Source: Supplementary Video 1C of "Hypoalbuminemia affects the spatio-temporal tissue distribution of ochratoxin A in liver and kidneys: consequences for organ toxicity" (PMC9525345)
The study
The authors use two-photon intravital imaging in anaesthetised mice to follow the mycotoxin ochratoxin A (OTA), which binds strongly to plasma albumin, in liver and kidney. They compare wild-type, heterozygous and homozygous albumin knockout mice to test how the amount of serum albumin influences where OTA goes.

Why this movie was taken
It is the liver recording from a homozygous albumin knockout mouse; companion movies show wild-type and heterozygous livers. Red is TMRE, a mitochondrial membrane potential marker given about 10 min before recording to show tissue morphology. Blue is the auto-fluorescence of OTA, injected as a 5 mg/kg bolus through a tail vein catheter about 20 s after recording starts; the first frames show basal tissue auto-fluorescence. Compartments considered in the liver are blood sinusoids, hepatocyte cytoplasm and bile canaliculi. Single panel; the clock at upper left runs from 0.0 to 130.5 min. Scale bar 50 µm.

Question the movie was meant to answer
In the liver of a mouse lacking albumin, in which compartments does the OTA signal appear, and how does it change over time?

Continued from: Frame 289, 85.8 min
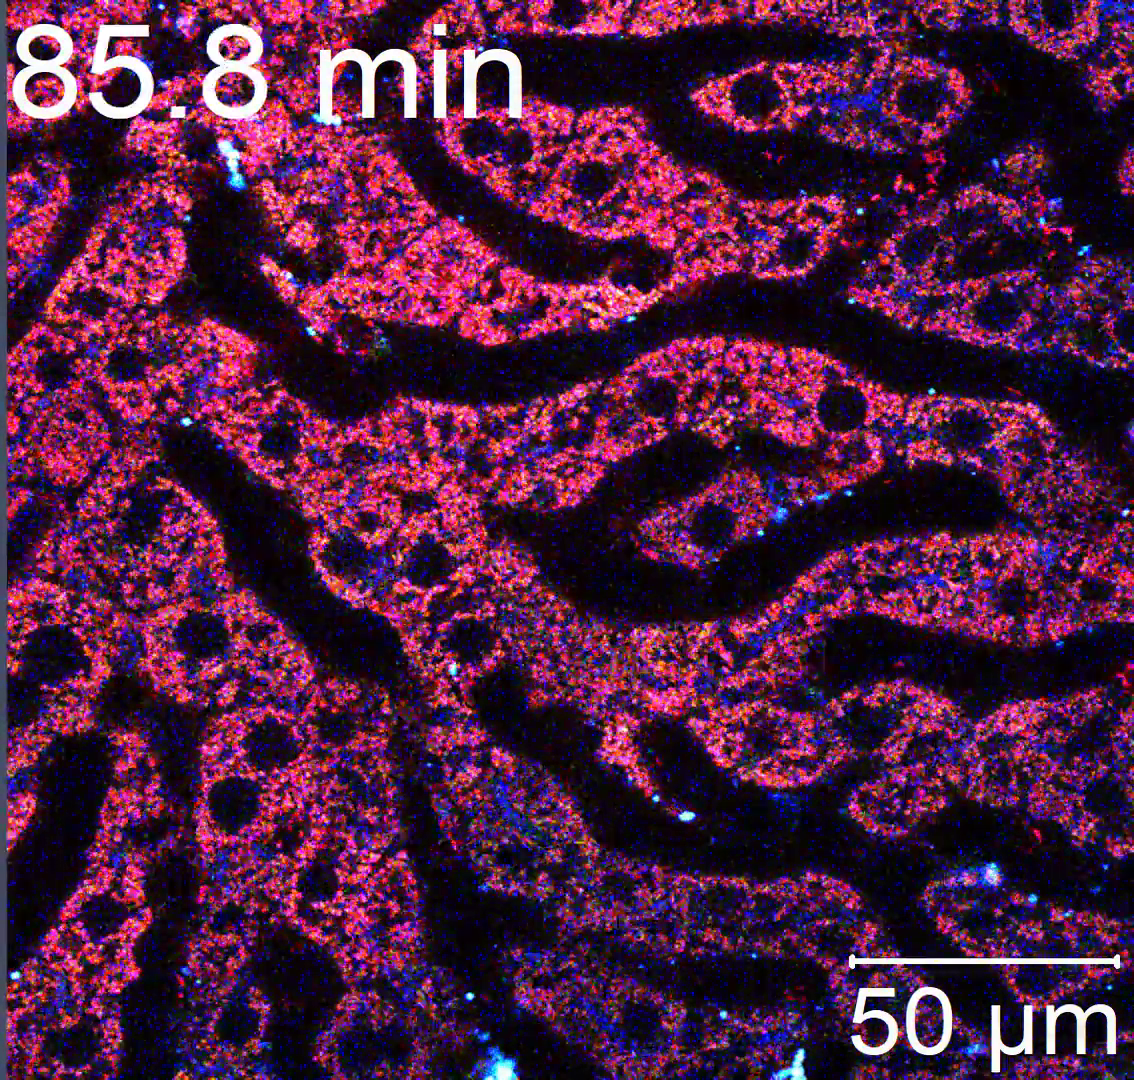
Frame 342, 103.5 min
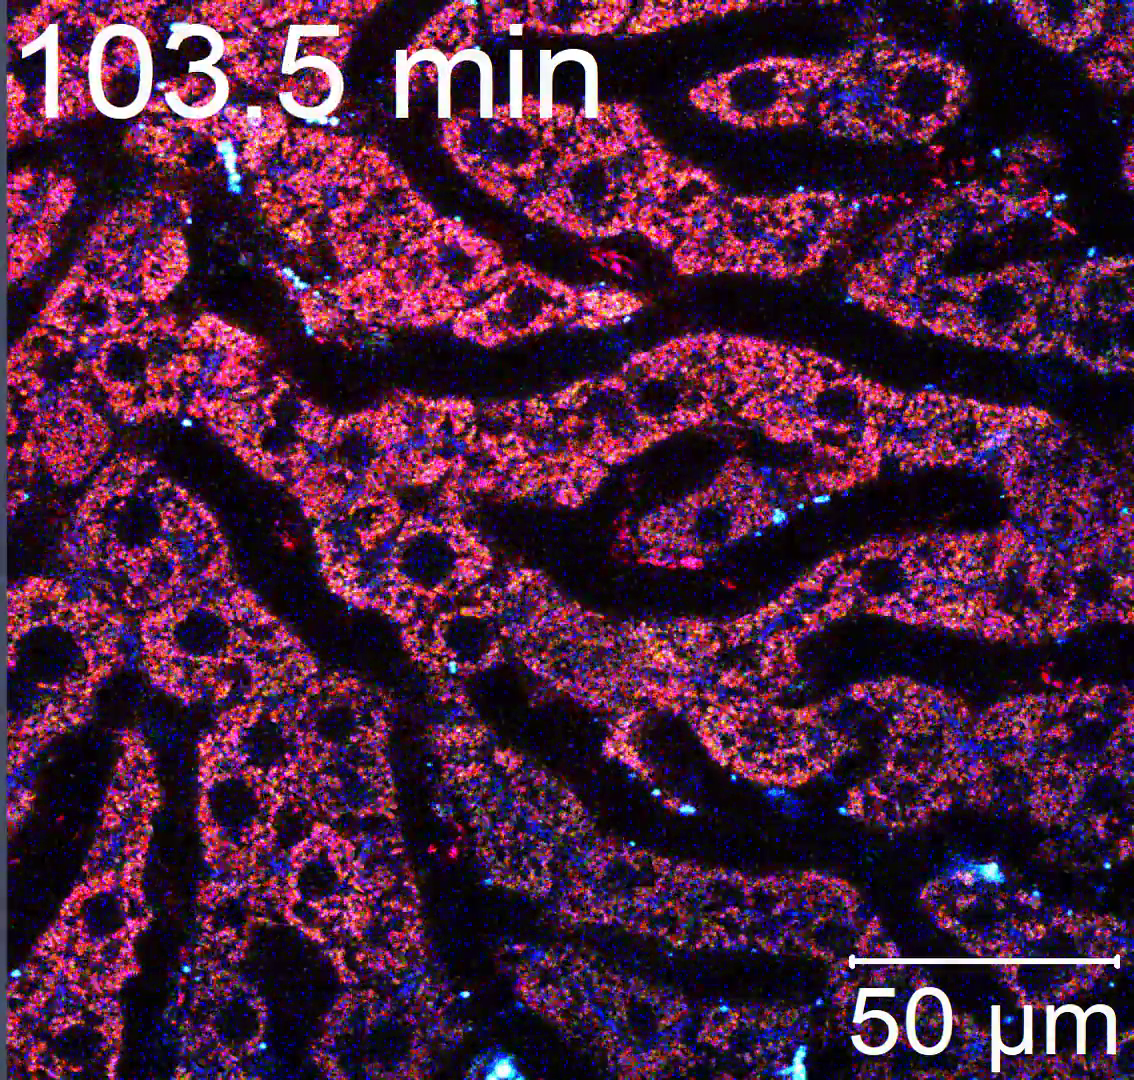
Canalicular OTA continues to clear slowly. Lines inside the hepatocyte plates cover about 1.4% of plate area at 101–103.5 min, against 1.7% at 83.5–86 min, with the tissue equally sharp. In the island of hepatocytes enclosed by sinusoids, the patch between the two nuclei is still bright at 94.5 min and somewhat weaker and more diffuse at 103.5 min; alone that is too small to call clearance, but it agrees with the field. Bile drainage probably exceeds the remaining supply from the cells. The sinusoids show no visible return of OTA. Hepatocyte mitochondria keep a granular TMRE pattern, though it has dimmed gradually since the start.

The blood compartment is livelier. Leukocyte-like cells with TMRE-labelled mitochondria pause for different times: one in the oblique sinusoid stays near the same place from about 93.5 to 103.5 min, whereas a cluster at the main bend at 94.5 min is gone by 97.5 min. At 103.5 min, an elongated cell lies where a side sinusoid joins the main one, and TMRE-bright material is flattened along another sinusoid wall, as expected of adhering or crawling leukocytes. OTA, surgery or imaging could each be responsible.

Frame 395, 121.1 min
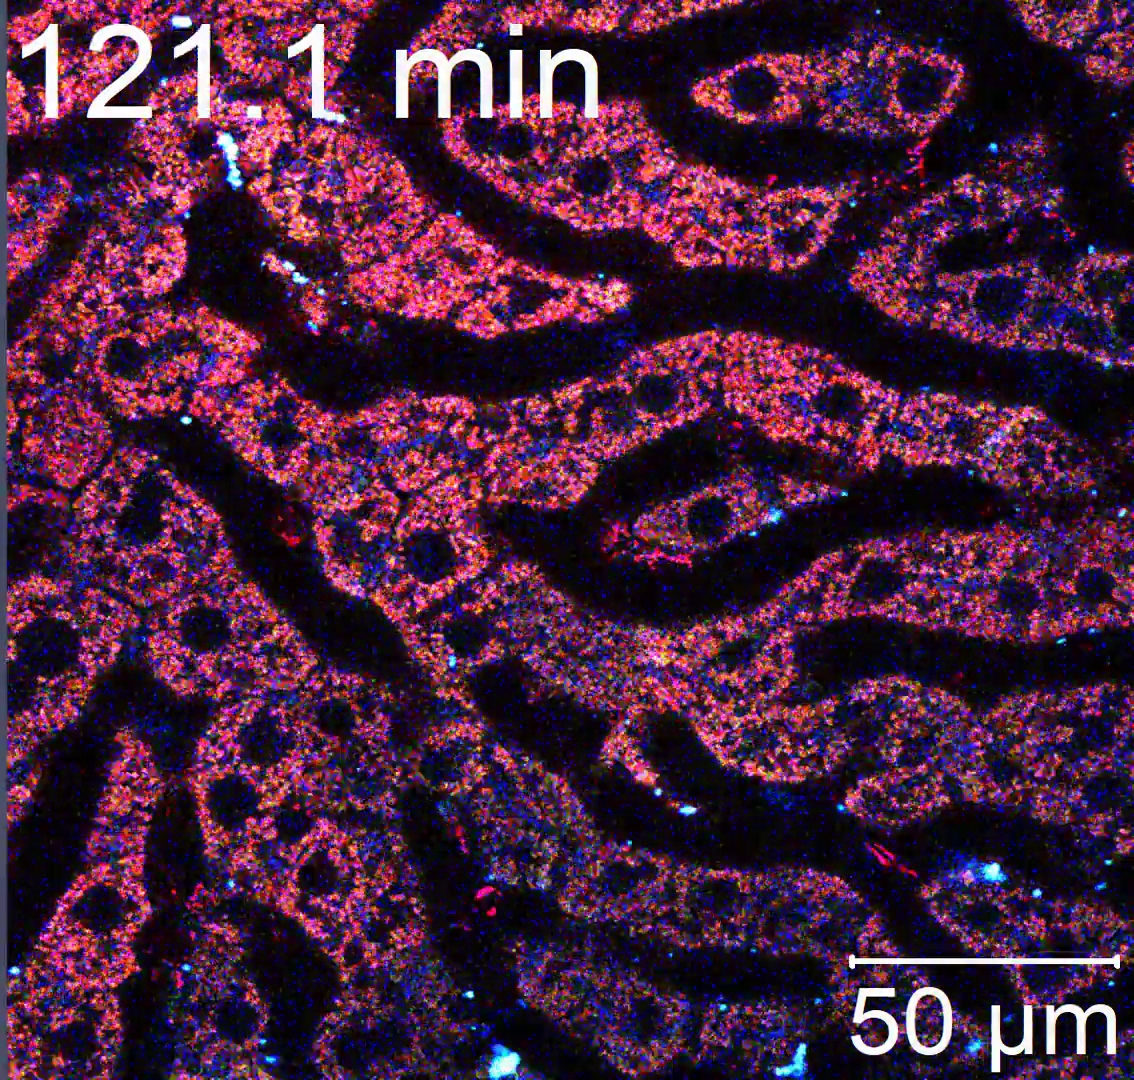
The canaliculi keep emptying: OTA-channel lines inside the hepatocyte plates are down to about 1.0% of plate area at 119–121 min, from 1.4% at 101–103.5 min, and the patch between the two nuclei in the hepatocyte island is now only a little brighter than the cytoplasm around it, although both nuclei are still in focus. Residual toxin therefore probably trickles into bile more slowly than bile carries it away. No visible OTA returns to the sinusoids. Hepatocyte TMRE is about a fifth lower than at the start but still granular, so two hours after OTA the mitochondria retain potential; a gradual fade alone cannot separate mild depolarisation from dye loss or bleaching.

The sinusoidal cells behave differently from one another. The cell at the side-branch junction has left by 105 min, whereas the one in the oblique sinusoid has now stayed near the same place since about 93.5 min while changing outline. That long stay fits firm adhesion, but also makes a resident Kupffer cell more plausible. TMRE-labelled material also remains along the wall of another sinusoid. An elongated cell lies at a lower vessel junction at 121.1 min but not 40 s earlier, so it has only just come into view, probably in passing.

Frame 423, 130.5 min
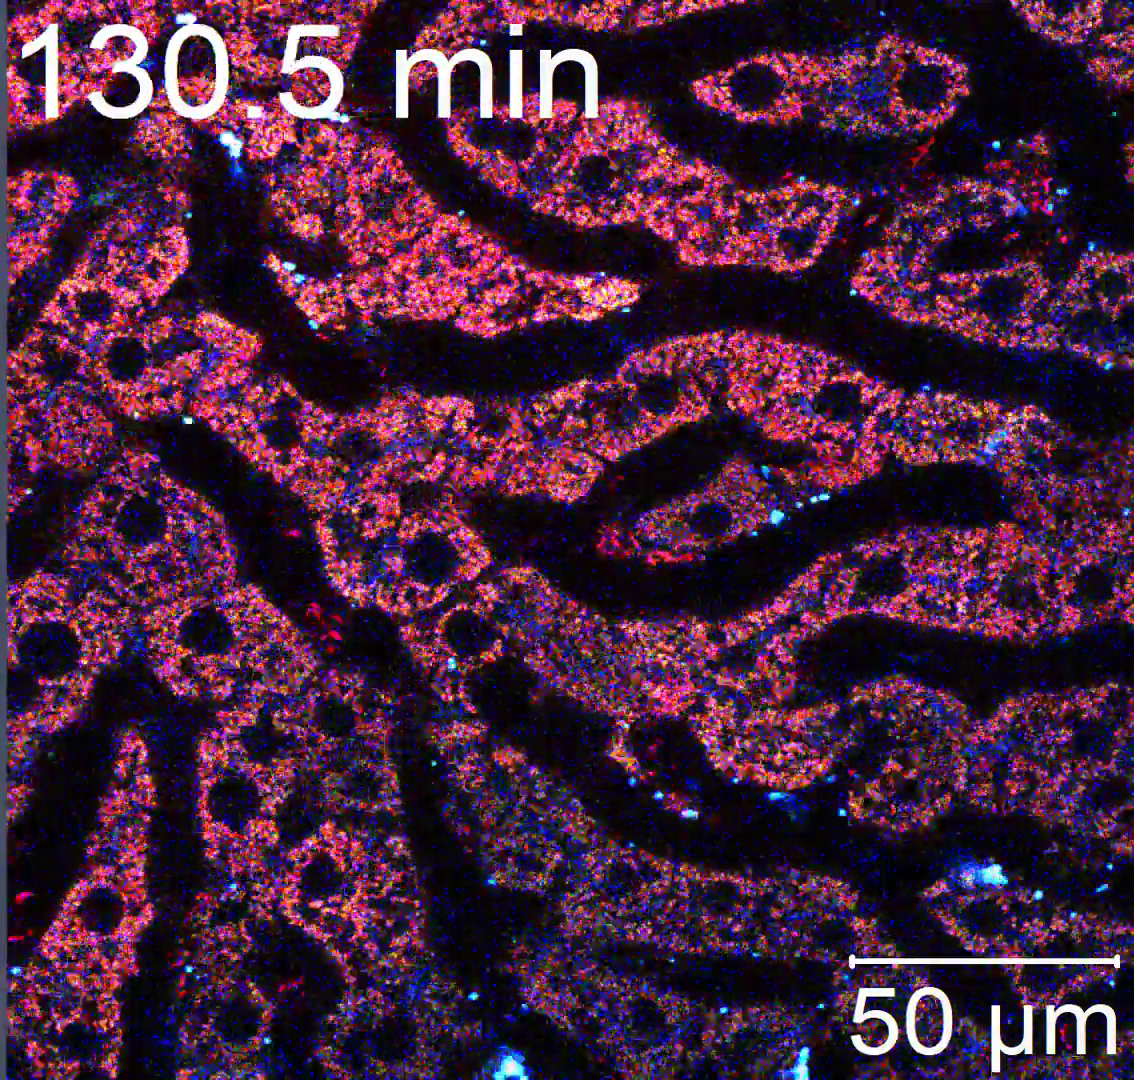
The recording ends with canalicular OTA largely cleared. Lines inside the hepatocyte plates cover about 0.7% of plate area at 128–130.5 min, roughly a quarter of the plateau near 30–40 min, and the patch in the island is faint. Over the whole movie, OTA passed through the sinusoids within two minutes, entered hepatocytes during that pulse, filled canaliculi over the next half hour and then drained slowly, as expected if free toxin leaves albumin-poor plasma quickly and is exported apically. The cytoplasm between canaliculi does not fall; its slow late rise runs alongside a growing non-OTA emission, so retained OTA cannot be told from endogenous fluorescence. TMRE fades by about a fifth but stays granular, without mitochondrial collapse.

Sinusoidal cells still differ in how long they stay. The elongated cell at the lower junction is gone by 121.8 min, having been in view for little over a minute at most, as expected of a passing cell. The cell in the oblique sinusoid becomes small and faint from 127.5 min, while TMRE-labelled material farther along that vessel appears at 125.8 and 130.5 min but not in between, so focus or separate cells could explain it as well as crawling.

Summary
In this albumin-knockout liver, blood in the sinusoids delivers OTA to hepatocytes, which take it up basolaterally and export it apically into bile. At 0.0 min, TMRE shows polarised hepatocyte mitochondria, and the sinusoids are nearly free of OTA-channel signal. OTA fills the sinusoids faintly at 0.6 min, has lost half its signal by 0.9 min and is almost gone by 1.5–2 min. Without albumin to retain it, free toxin probably leaves plasma through distribution, hepatic uptake and renal loss. Hepatocytes gain a small cytoplasmic signal during this pulse and keep it after the blood clears, while their nuclei stay dark. Lines within plates, probably canaliculi, emerge from 2–4 min, are distinct by 4.5–7 min, reach a plateau at about 30–40 min and fall to roughly a quarter of that by 130 min. TMRE-labelled, leukocyte-like cells pause in sinusoids; one is clear from about 38 min and crawls along the wall at 63–66 min. Hepatocyte TMRE fades by about a fifth but stays granular, without mitochondrial collapse.

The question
The movie answers largely. The sinusoidal phase is clear and brief: OTA appears in blood at 0.6 min, is nearly gone by 1.5–2 min and does not visibly return. The cytoplasmic phase is small: a step during the first minute that persists; its slow late rise accompanies a growing endogenous-like emission and is not firm evidence of more OTA. The canalicular phase is the strongest lasting signal: segments absent before injection cover about 1.3% of plate area at 4.5–7 min, 3.1% at 38–40 min and 0.7% at 128–130.5 min, while tissue sharpness stays similar. Short segments rather than a connected network are expected in a thin section, but no bile marker confirms their identity. In the companion wild-type and heterozygous movies, blood keeps roughly half or more of its peak OTA signal for two hours and comparable canalicular lines are almost absent. This supports faster hepatic uptake and biliary export when albumin is missing, as reported for the study (PMC9755509), although each movie shows one field.

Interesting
First, a leukocyte-like cell with TMRE-labelled mitochondria stays beside a bend, then crawls about 17 µm at roughly 6 µm/min and halts near another cell. Similar material was in a cross-cut sinusoid from about 11–14 min. This could be inflammatory recruitment or routine patrol. I am fairly confident of intravascular crawling, but not of cell type or cause. Ly6G and F4/80 labelling with vehicle-injected controls would test this.

Second, the mitochondrial grains shift in emission balance, as another spectral component rises nearly threefold and TMRE fades. The wild-type and heterozygous movies show a similar rise, so missing albumin is not needed for it. Flavin fluorescence, lipofuscin, TMRE change or laser exposure could contribute; since all three mice received OTA, vehicle, unlabelled and laser-only controls are needed.

Third, hepatocyte plates differ in TMRE strength, some in the lower field looking dimmer throughout. In mouse liver, injected TMRE labels periportal hepatocytes more strongly than pericentral ones (PMC5316407, PMC8166722), so the dim plates may be nearer a central vein, although depth could also contribute. Z-stacks with glutamine synthetase and E-cadherin staining would test this.

